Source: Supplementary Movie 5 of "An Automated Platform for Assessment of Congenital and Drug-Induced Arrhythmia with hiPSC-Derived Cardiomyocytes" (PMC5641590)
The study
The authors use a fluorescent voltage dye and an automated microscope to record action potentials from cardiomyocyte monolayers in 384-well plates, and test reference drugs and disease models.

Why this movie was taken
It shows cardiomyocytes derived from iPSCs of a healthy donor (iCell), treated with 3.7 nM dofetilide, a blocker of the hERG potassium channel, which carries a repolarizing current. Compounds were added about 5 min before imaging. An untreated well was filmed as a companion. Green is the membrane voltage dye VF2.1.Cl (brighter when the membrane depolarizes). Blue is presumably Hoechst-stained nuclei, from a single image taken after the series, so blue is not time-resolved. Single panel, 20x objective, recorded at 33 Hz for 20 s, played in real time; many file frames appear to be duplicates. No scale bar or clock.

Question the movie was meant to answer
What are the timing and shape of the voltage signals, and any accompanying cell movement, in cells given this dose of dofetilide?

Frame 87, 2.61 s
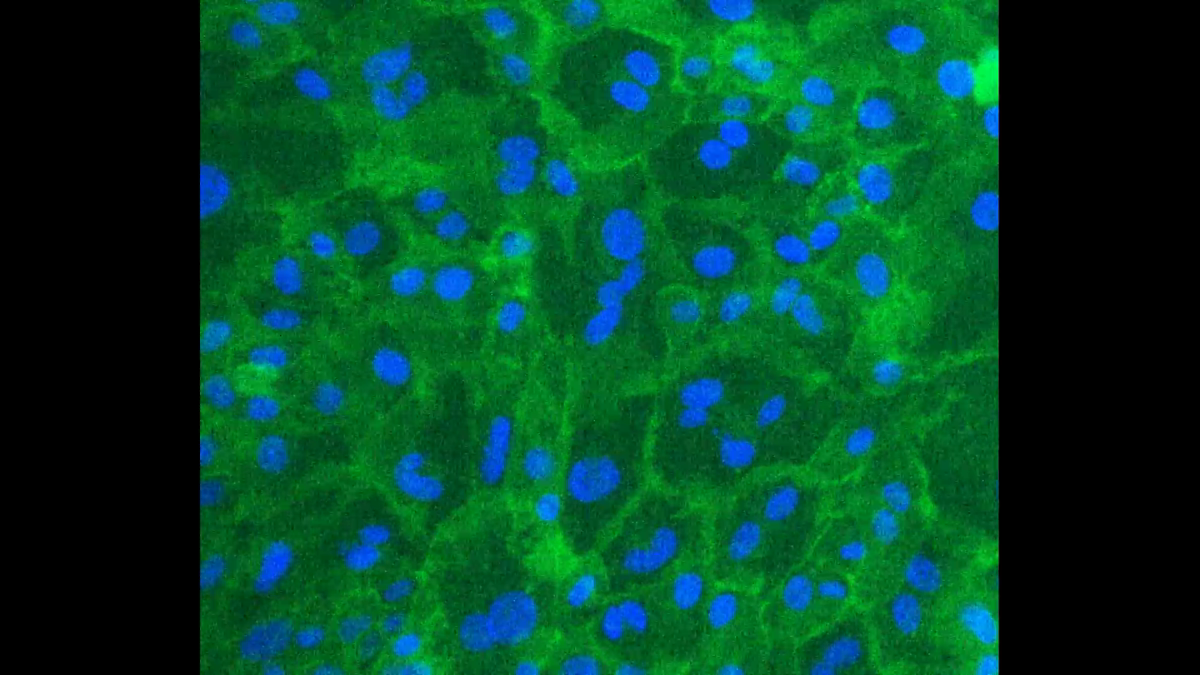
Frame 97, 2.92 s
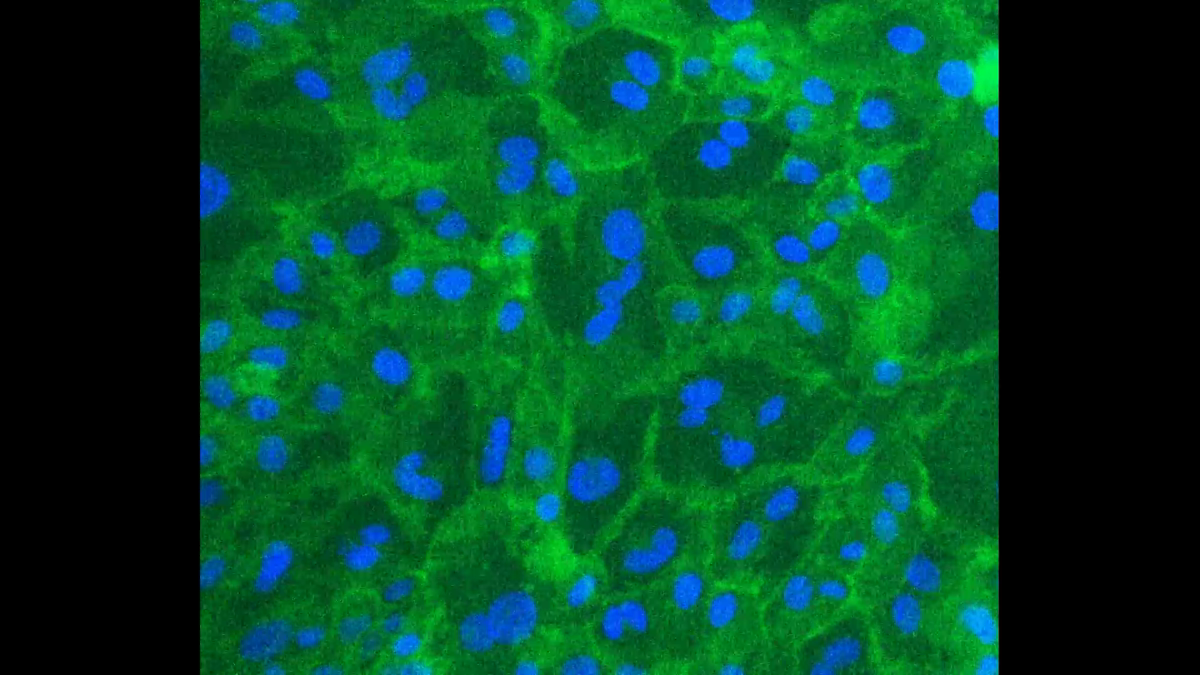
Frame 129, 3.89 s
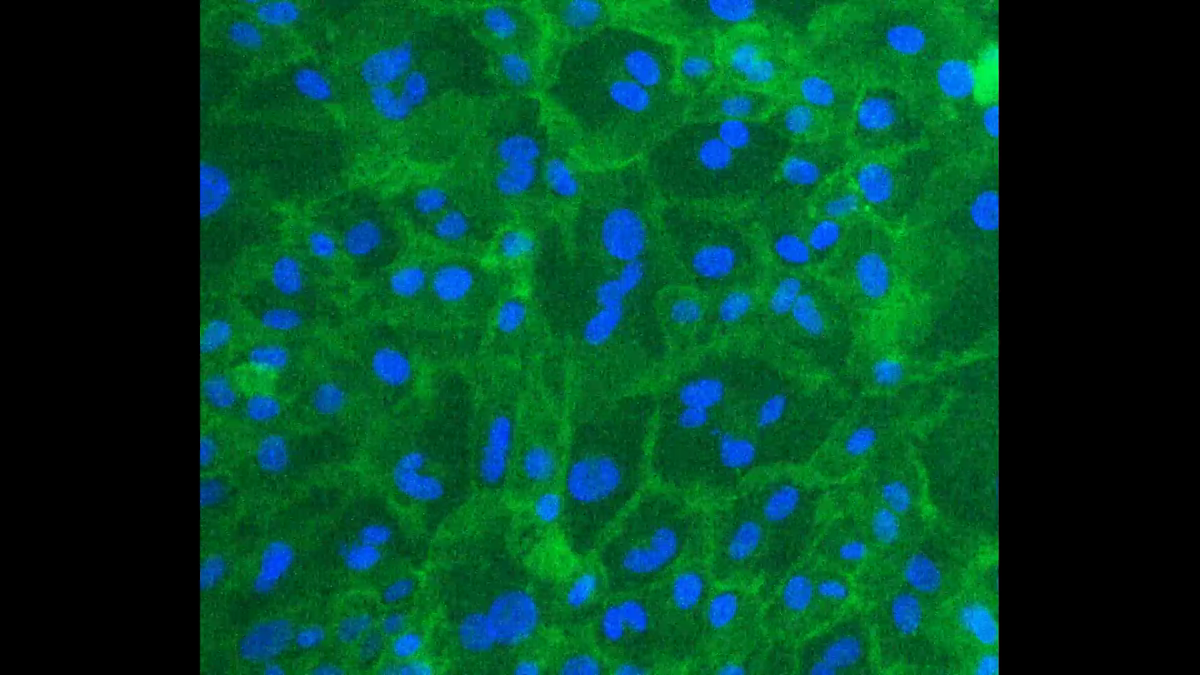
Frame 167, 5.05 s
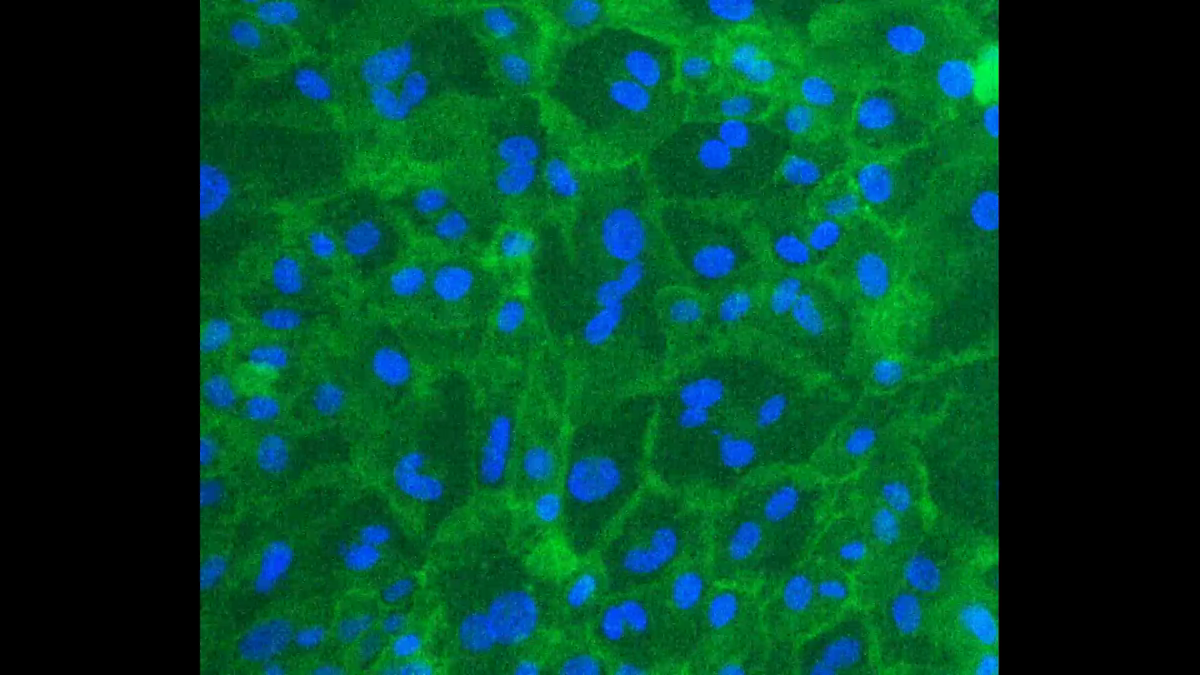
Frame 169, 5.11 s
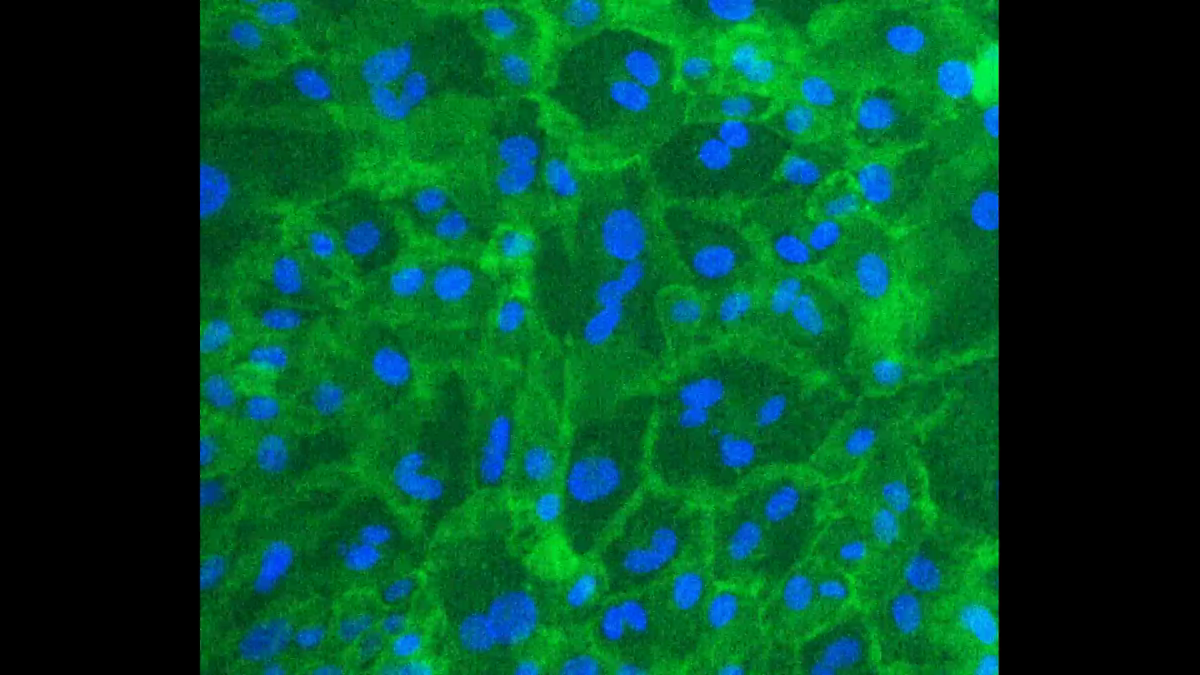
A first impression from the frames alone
Early afterdepolarizations share a period near 0.5 to 0.6 s in different beats. Seen in the measured dye trace: rebound peaks fall near 2.4, 2.98 and 3.5 s, then 9.6, 10.15 and 10.7 s, then 18.4, 18.8, 19.3 and 19.9 s. Most intervals are 0.5 to 0.6 s (one is about 0.4 s), although rebound size varies from barely visible to about half an upstroke. From the companion movies, the 100 nM well oscillates every 0.63 s and an untreated action potential lasts 0.61 s. Inference: dofetilide may expose a membrane oscillator already present in these cells, with higher doses holding the sheet in that oscillation for longer. The usual account of isolated calcium-channel reopenings does not by itself predict a conserved period. The match to the untreated duration may be coincidence.

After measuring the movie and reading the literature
Drug-induced rebounds are roughly, not strictly, evenly timed
When a potassium-channel blocker stalls the recovery of lab-grown heart cells, the voltage rebounds about every half second in this well, but two wells at higher doses do not keep exactly that spacing, and a roughly steady rebound interval is already expected from published theory.

What cannot be tested comes first. This is one well per dose, filmed for voltage only, so neither the cause of the rhythm nor an effect of dose can be shown here.

Dofetilide blocks hERG, the current that ends the heart cell's action potential. In this well (3.7 nM) the plateau lasts seconds and the sheet then rebounds several times. The clear rebounds are real: far above a noise of 0.08 grey levels, present in 48 of 48 tiles for 10 of 12 peaks, and not explained by keyframes or movement. Two peaks, at 16.48 and 18.35 s, are marginal. Neither untreated movie shows rebounds.

The spacing is fairly regular: 9 of 10 intervals are 0.37 to 0.58 s, mean 0.53 s. The tenth, 0.74 s, leads into a depolarization at 17.79 s that moves the cells and is probably a new beat. The first reader's description is broadly right, though it omits the rebound at 17.04 s.

A single shared period is not supported. At 11 nM, 14 of 23 intervals average 0.64 s and 9 average 0.96 s; at 100 nM the period is 0.631 +/- 0.010 s. Short intervals are similar, but Movie 5 differs from both. Figure 3A's seventh row looks slower than the eighth, and E-4031 in Supplementary Figure 3 gives much faster firing in another preparation. The untreated duration is 0.50, 0.58 or 0.67 s depending on threshold, so that match is weak.

I first read a link between takeoff level and interval as evidence for a slowing oscillator. It did not survive: it vanishes in the short intervals of Movie 6 (rho +0.03, n = 14), is not significant in Movie 5 without the 17.79 s event (rho -0.50, p = 0.17, n = 9), and arises from descent time.

What remains is ordinary. PMC6283611 treats early afterdepolarizations as an oscillation with an interval set mainly by calcium-channel kinetics, insensitive to conductance, and 200 to 500 ms in isolated myocytes. So the premise that the usual account predicts no conserved period is wrong. PMC3396384 reports afterdepolarizations or depolarization under hERG block in iPSC cells, and models oscillation on a depolarized level. In the source paper, isradipine removes the late notches of 3 nM dofetilide, which fits calcium-channel dependence. Spontaneous calcium release remains possible.

The paper plots what appears to be this trace and names its afterdepolarizations, without intervals in what I read. The new residue is a set of interval values from three wells. Interest is low.

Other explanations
1. A pre-existing fixed-period oscillator in the untreated cells, merely exposed by drug: about 7%. For: short intervals lie in a narrow 0.37 to 0.74 s range in all three drug wells, and the two higher doses agree at 0.63 to 0.64 s. Against: Movie 5 is shorter (0.53 s); Movie 6 has 9 of 23 intervals near 0.96 s; untreated wells show no extra peaks (13 of 13 peaks in Movie 4 are full beats), though an oscillator hidden during a normal short beat would not be visible. Match to untreated duration depends on threshold: APD50 0.503, APD75 0.584, APD90 0.672 s. In Figure 3A the seventh row has peaks about 50 px apart against 41 px for the eighth, about 0.77 s if the eighth is 0.63 s (manual estimate; doses assigned by row order). 
2. Spontaneous calcium release driving exchanger current: about 10%. No calcium channel in the movie; little movement during rebounds argues weakly against it. 
3. Waves re-entering from outside the field: about 2%. Small tile lags, but the field is a small part of the well. 
4. Coding, movement or duplicate frames: under 1% for the clear rebounds; the 16.48 and 18.35 s peaks are too small to be sure.

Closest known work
Nearest: PMC6283611, opened. Inter-EAD interval is set mainly by L-type calcium kinetics and the Hopf-homoclinic structure, is insensitive to maximal conductances, and is 200 to 500 ms in isolated ventricular myocytes. Same: a near-constant interval with variable size. Differs: single cells and models; our intervals are slightly longer, in an iPSC sheet. It contradicts the premise that the usual account predicts no conserved period. Left as new: only the interval values for these wells. 
PMC3396384, opened: E-4031 in human iPSC clusters gave EADs in 8 of 21 and depolarization in 13 of 21, with faster firing in the example shown; its model oscillates on a depolarized level as IKr falls. Differs: no interval comparison across dose in the passages read. 
PMC7889062, opened: E-4031 causes alternans and EADs in iPSC cardiomyocytes. 
PMC4792449, PMC5379775, PMC6965073: only abstract openings seen.

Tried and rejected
Takeoff level as the cause of interval length: fails within short intervals of Movie 6 and without the 17.79 s event in Movie 5; explained by descent time. One exact period across doses: rejected for these wells. Match to untreated duration: depends on threshold. Video coding, movement and unsynchronised cells do not explain the clear rebounds. A first movement script failed on a library option and was rerun. Takeoff values in a check were partly entered by hand; a check replaces them with automatic ones.

